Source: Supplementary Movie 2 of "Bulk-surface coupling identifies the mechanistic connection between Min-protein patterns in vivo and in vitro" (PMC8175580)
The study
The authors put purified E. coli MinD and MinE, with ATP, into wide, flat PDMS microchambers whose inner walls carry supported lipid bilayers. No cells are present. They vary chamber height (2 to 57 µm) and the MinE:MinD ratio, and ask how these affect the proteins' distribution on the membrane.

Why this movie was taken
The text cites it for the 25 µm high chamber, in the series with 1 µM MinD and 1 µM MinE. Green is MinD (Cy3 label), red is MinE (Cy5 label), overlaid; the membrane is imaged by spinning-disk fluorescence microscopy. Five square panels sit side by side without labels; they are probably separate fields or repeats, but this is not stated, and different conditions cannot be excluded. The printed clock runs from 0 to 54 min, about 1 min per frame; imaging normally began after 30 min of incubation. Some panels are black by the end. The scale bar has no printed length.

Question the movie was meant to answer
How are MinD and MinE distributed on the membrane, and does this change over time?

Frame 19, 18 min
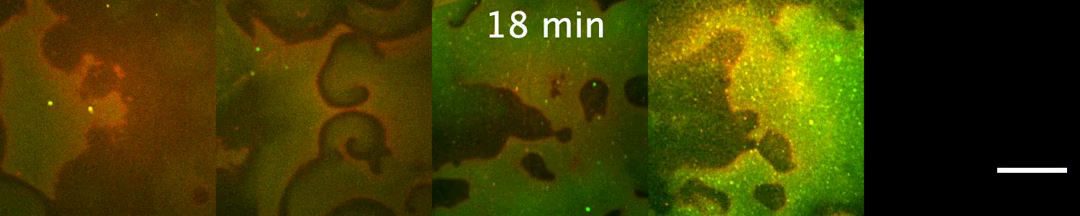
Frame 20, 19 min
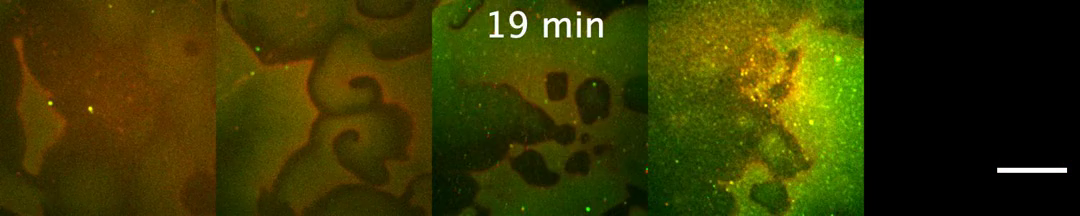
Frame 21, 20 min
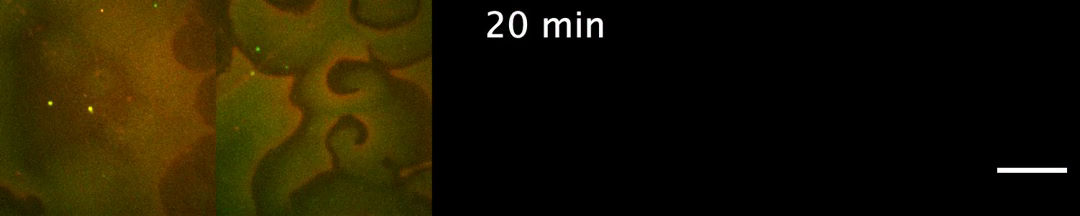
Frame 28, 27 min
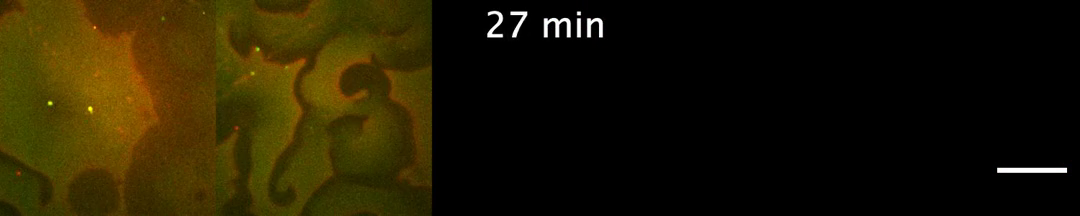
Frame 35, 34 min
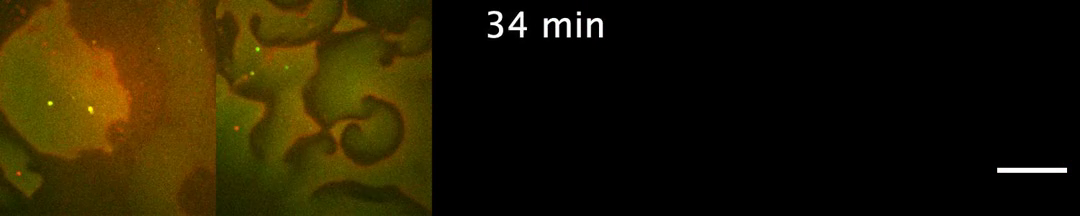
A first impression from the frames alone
Near-synchronous clearing winds up into a shortening wave train. Frames show: up to about 14 min, holes and soft patches open in many places and most of the field clears and reloads almost together. From about 20 min, release enters repeatedly from one side. By 41-54 min, two smooth, roughly parallel release edges are in the field at once. With the noted speeds and periods (about 28 µm/min with 5 min, then 15 µm/min with 7 min, bar taken as 100 µm), speed times period falls from about 140 to about 105 µm. This roughly matches the gap between the two late edges. Inference: the phase gradient across the membrane steepens, as if one side cycles slightly faster and keeps gaining phase. The slowing and the new order may then be one process, with uniform oscillation giving way to a train of phase waves without a spiral core in view.

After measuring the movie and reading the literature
Membrane proteins' shared rhythm winds into converging waves
In one cell-free chamber field, two bacterial proteins first bind and leave the membrane almost in unison, but because the edges cycle slightly faster than the middle, the timing gap grows each cycle until waves run inward and die at the slowest spot; only one of five other oscillating fields did the same.

What cannot be tested comes first: nothing in this movie separates phase waves from waves sent by a source just outside the right edge. That needs a wider view or a barrier. And the effect is not general: of five other oscillating fields, one shows it.

MinD and MinE bind and leave a membrane in cycles. In field 1 the patch at first loads and clears nearly together; by the end bands travel through it. At y=80 the slowest place trailed the right edge by 1 min at the first release and 11 min at the tenth, about 0.3 to 1.8 cycles. Between 13 and 48 min the right edge made 7.08 cycles and the slow place 5.80; the spatial pattern gained 1.39 cycles. The extra late band is therefore extra cycles at the fast side. Right-half wavelength fell from about 400 to 94 um and apparent speed from about 85 to 12-17 um/min.

Two details of the first reading fail. Waves arrive from left and lower left as well as from the right, and die on a shrinking interior patch. A spiral end is in view at lower left from about frame 33. Winding is also uneven: towards the top edge it hardly grows.

Periods rise smoothly from right edge to sink, 5.4 to 6.8 min. A slowing source seen with delay would do the opposite, and full entrainment would give one period behind a boundary. So weakly coupled local clocks of different rate fit best, at about 65%. Against this, the outer right strip is nearly locked in the last cycle (6.2 and 6.3 min, 8.2 at the sink).

Movie 1's 15 um panel winds the same way, about 0.5 to 1.5 cycles, with no defects. Four of four long tiles in Movie 13 do not. Two of them slow strongly while the lag stays near 0.6 cycle. Slowing and winding are therefore separable, against the reader's idea of one process. True travelling waves at 57 um keep their wavelength. Slow zones lie in different places in different fields, against an optical cause.

The paper names phase waves and plots a steepening 15 um kymograph without comment; its period and wavelength maps give one value per condition. Frog-egg extract shows a like sequence, with sources about 20% faster than the slowest places. This is a measured new case of a known behaviour. What sets the local periods, and why some fields do not wind, is unknown.

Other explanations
1. A faster spiral or target beyond the right edge entrains the field (about 30% as main cause, probable as late contributor). For: in-field spiral drives the lower-left corner; field 2 is full of spirals (late period about 4.4 min); late near-locking at right; the fields that do not wind show winding is not automatic. Against: in frames 32-45 period is graded 5.5, 5.7, 6.0, 6.3, 6.7, 7.1 from x=208 to 70, not uniform behind a boundary; Movie 1's 15 um panel winds without a defect in view. The field edge prevents a decision. 2. Delay from one slowing source: against, as delayed sites would show shorter periods. 3. Light or optics slowing the centre (under 5%): slow zone is left of centre here, at the right edge in Movie 1's 15 um panel. 4. Constant phase lag plus global slowing: excluded in field 1 and Movie 1's 15 um panel, but it does fit Movie 13's 15 um E:D 1 field. 5. Drift, scaling, splicing: excluded. 6. Chamber-height or E:D gradient as cause of local periods: plausible, untested.

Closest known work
Nearest opened: PMC7755385 (passages), Xenopus egg extract: first mitosis near-concerted and read as a phase wave, later waves from sources about 20% faster than the slowest places, entraining growing areas. Same: concerted start, period differences of about 20%, waves from fast places. Different: cytoplasm, nuclei as pacemakers. PMC7314552 (passages): mitotic waves slow as period lengthens, read as sweep-to-trigger change. Source PMC8175580 (opened): phase waves named, a similar 15 um kymograph plotted. Left as new: measured phase winding and local period map in two Min fields, with slowing fields that do not wind. Min papers seen only as search abstracts: PMC8155659, PMC9883515, PMC5473585, PMC6158289; none mentions winding. Ivanov and Mizuuchi 2010 and classic chemical kinematic-wave papers not opened.

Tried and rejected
Early-period maps (frames 4-20): about 1/min sampling against 3.5-4 min periods gives wild values. My first claim of a repeat in Movie 13's 15 um E:D 1 field was dropped: its lag is constant in cycles. Matching field 1 to Movie 1's 15 um panel failed (mean r at most 0.09). Panel 4 of the main movie is Movie 13's 25 um E:D 1 tile (r=1.0), which supports 25 um repeats, but field 1 has no labelled match. Movie 13 tiles at 6-8 um and 15 um E:D 0.75 are too slow for the analysis. Fields 3-5 end by about 20 min. The spot-map test has an imperfect negative control (field 1 against 2 gives 0.42). E:D 2 tiles have 2.6-5 min intervals at about 1/min, with missed events. Literature searches found no Min paper on winding.

